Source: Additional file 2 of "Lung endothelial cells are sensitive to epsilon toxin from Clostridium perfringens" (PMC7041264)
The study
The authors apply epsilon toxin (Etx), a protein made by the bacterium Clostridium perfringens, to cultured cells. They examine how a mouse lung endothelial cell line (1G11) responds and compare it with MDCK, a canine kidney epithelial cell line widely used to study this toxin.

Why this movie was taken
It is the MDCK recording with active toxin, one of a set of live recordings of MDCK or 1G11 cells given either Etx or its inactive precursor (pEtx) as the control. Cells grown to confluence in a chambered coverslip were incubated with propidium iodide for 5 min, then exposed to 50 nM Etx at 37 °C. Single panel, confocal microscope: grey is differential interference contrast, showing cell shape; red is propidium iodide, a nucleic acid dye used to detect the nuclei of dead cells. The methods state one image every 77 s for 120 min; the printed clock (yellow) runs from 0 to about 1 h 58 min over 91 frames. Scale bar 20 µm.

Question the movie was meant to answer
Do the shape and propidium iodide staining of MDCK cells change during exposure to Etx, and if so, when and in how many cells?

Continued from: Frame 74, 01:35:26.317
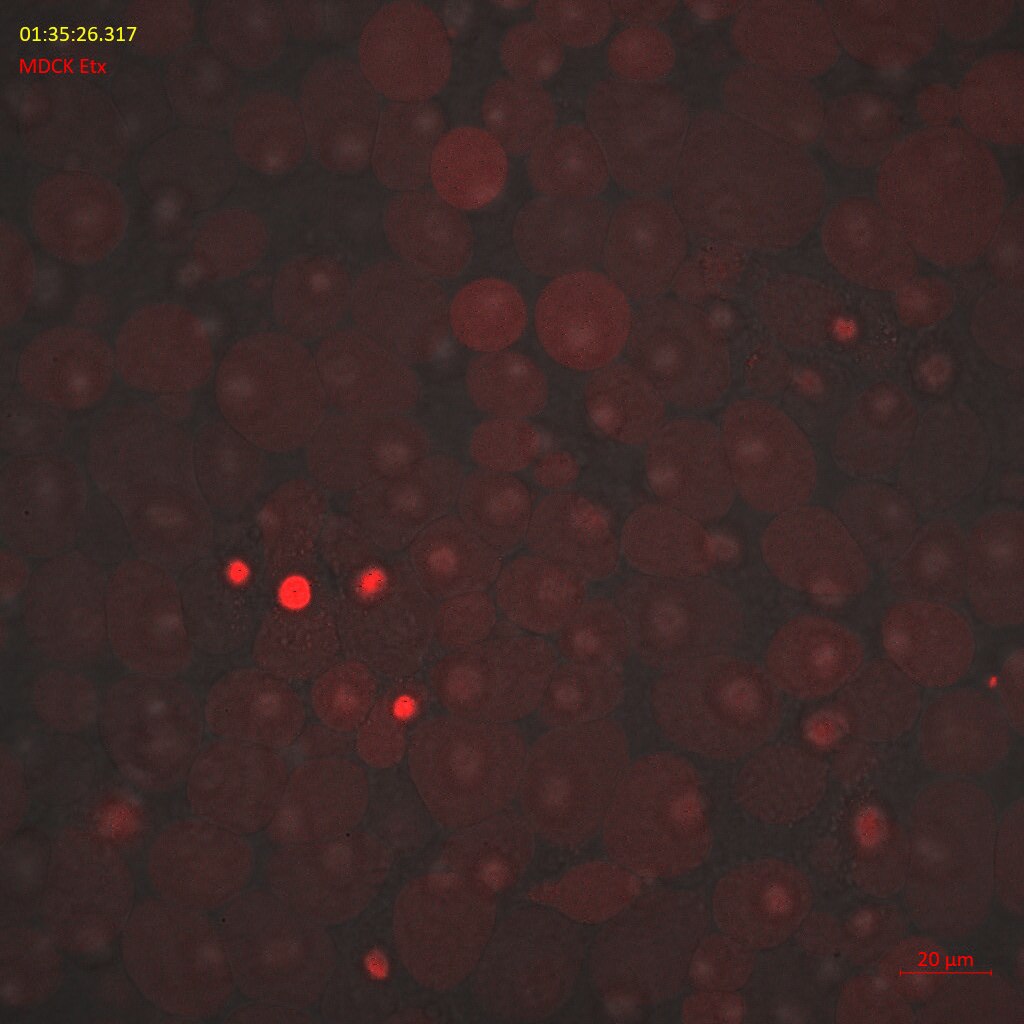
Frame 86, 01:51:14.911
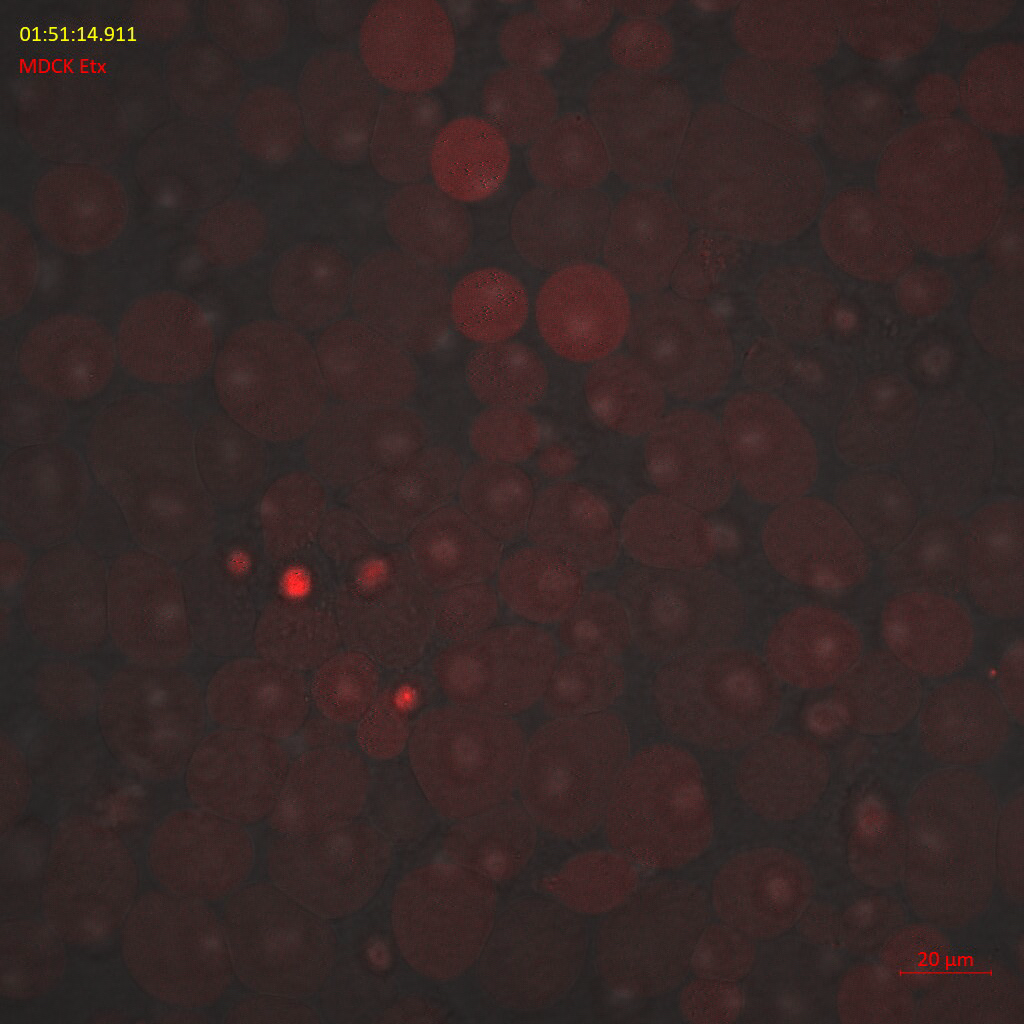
The MDCK sheet is close to its end state, with only the stragglers still swelling. At centre-left and lower right, granular flatter cells smooth into rounded profiles, and a cell near the lower edge draws in its remaining pointed end without losing it. No further cell develops the even, strong propidium iodide glow seen in four upper-centre cells. Those four keep their round outlines and hold or slightly gain signal for 16 min, suggesting that their swollen membranes, though leaky to dye, still retain most large nucleic acids.

Other domes keep losing cytoplasmic stain, by nearly a fifth over the same period. Because the four bright cells do not fade, bleaching cannot be the main cause; loss or breakdown of RNA in cells that leaked earlier is more likely.

The remaining bright nuclei fade gradually, including those at centre-left and lower right, without their cytoplasm brightening. Several become pale, dark-rimmed spots in transmitted light, which favours nuclei lying below the section as domes rise or focus drifts. Slow nucleic acid loss may add to this, so fading is not recovery. Cells still hold their places: barrier and shape have failed throughout the sheet without visible detachment.

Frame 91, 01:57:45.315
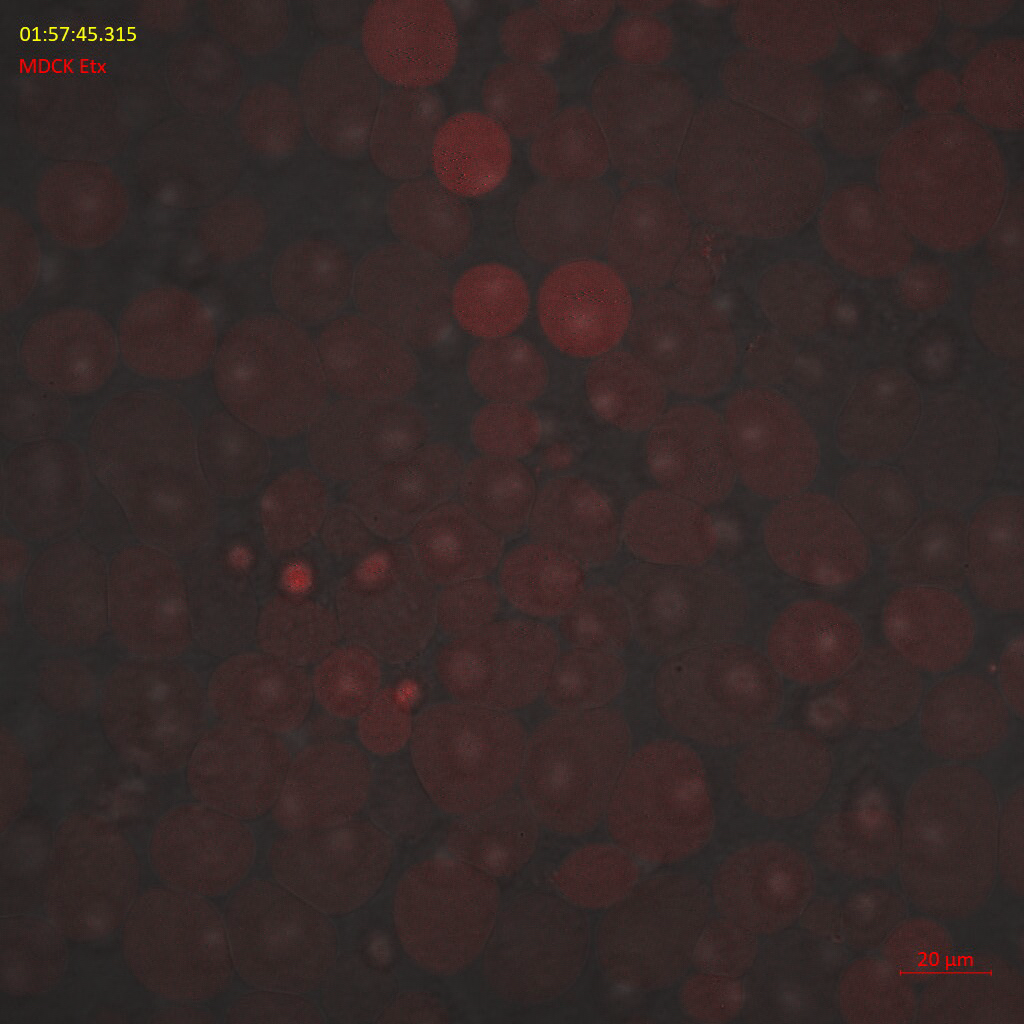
The MDCK sheet has reached a near-stationary end state. Most swollen, permeable cells keep their size and outline over these 6.5 minutes, so the gradients driving water entry are probably almost spent. A few stragglers still finish swelling: granular texture fades a little further at centre-left, and the cell near the lower edge draws in its last pointed end to become a nearly smooth oval.

The few remaining bright nuclei at centre-left dim steadily without a matching rise in their cytoplasm, again favouring displacement below the section, with slow nucleic acid loss possible. The four evenly stained cells stay round and bright and no fifth joins them, while other domes still fade slightly, so the four probably retain more of their nucleic acids.

Over two hours, dye entry began at about 25 min and reached essentially every cell at its own time. Rounding mostly followed dye entry, but preceded it in at least one late cell, and no detachment was visible. In the matching pEtx recording, attached MDCK cells neither stain nor round into domes through 1:47, which ties both changes to the active toxin, from one field of each.

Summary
MDCK cells form a sealed epithelium whose plasma membranes maintain ion gradients and volume. Etx is known to form pores in such membranes, passing molecules up to about 1 kDa [PMC3140917]. At time zero the sheet is flat and excludes propidium iodide, apart from a few loose dead cells and debris. Granular relief from about 9 min and sharp nuclei from 21 min could be early ionic injury, but focal drift alone produces the same views in the pEtx recording. Dye enters attached cells at about 25 min, reaches over half of them by 36:44 and about four-fifths by 40:40. Each nucleus fills over minutes, usually nucleoli first, beside darker neighbours, so barriers fail cell by cell through a sustained leak. Leaky cells begin to become smooth, rounded domes at about 50 min, and most have done so by 79 min, probably by water entry. Upper-centre holdouts admit dye mostly after 69 min, the last of them after 75 min, then load steadily until they outshine the rest. Other cells' cytoplasm and nuclei fade. By 1:57:45 shape change has nearly stopped, without visible detachment.

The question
Yes: both shape and staining change, in essentially every visible attached cell. Staining begins at about 25 min, is still a minority at 28:55, involves about four-fifths of cells at 40:40 and reaches the last cells by about 1:20 to 1:25. Marked rounding starts in a few cells at about 50 min, is widespread at 1:09:18 and nearly complete at 1:57:45. The movie answers clearly whether, and for dye roughly when and in how many cells. It answers only partly when shape first changes, because focal shifts confound the subtle changes before 26 min, and fading nuclei make late counts unreliable. In the matching pEtx recording, followed to 1:47, attached cells neither stain nor form domes, so active toxin is the likely cause, judged from one field each.

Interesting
1. The last cells to admit dye become the evenly glowing ones: four dark upper-centre cells at 1:09:18 match four glowing cells at 1:57:45. Their signal rises gradually, with no sign of nuclear rupture, while neighbouring cytoplasm loses about 40% of its stain between about 1:18 and the end. I am confident of the divergence, which bleaching or focus alone would not give. Late leakers may retain RNA that earlier leakers have lost. RNA and nuclear-envelope reporters, with toxin-binding measurements, would test this.

2. Marked doming usually follows dye entry, but at least one late cell, at the top edge, was smooth and round by about 1:09 and took up visible dye only after about 1:15. Swelling may therefore need only ion and water flow, with dye entry depending on larger or more numerous leaks. Confidence is moderate, from few cells. Osmoprotectants of graded size, labelled dextrans and volume imaging would test it.

3. Bright nuclei fade and narrow, usually without their cytoplasm brightening. Many less intensely stained nuclei dimmed together by about a quarter at 1:02:49, so focal displacement contributes. Nuclear shrinkage, reported for Etx [PMC5983268], and nucleic acid loss remain possible. Confidence is low. Z-stacks with labelled histone would separate these.

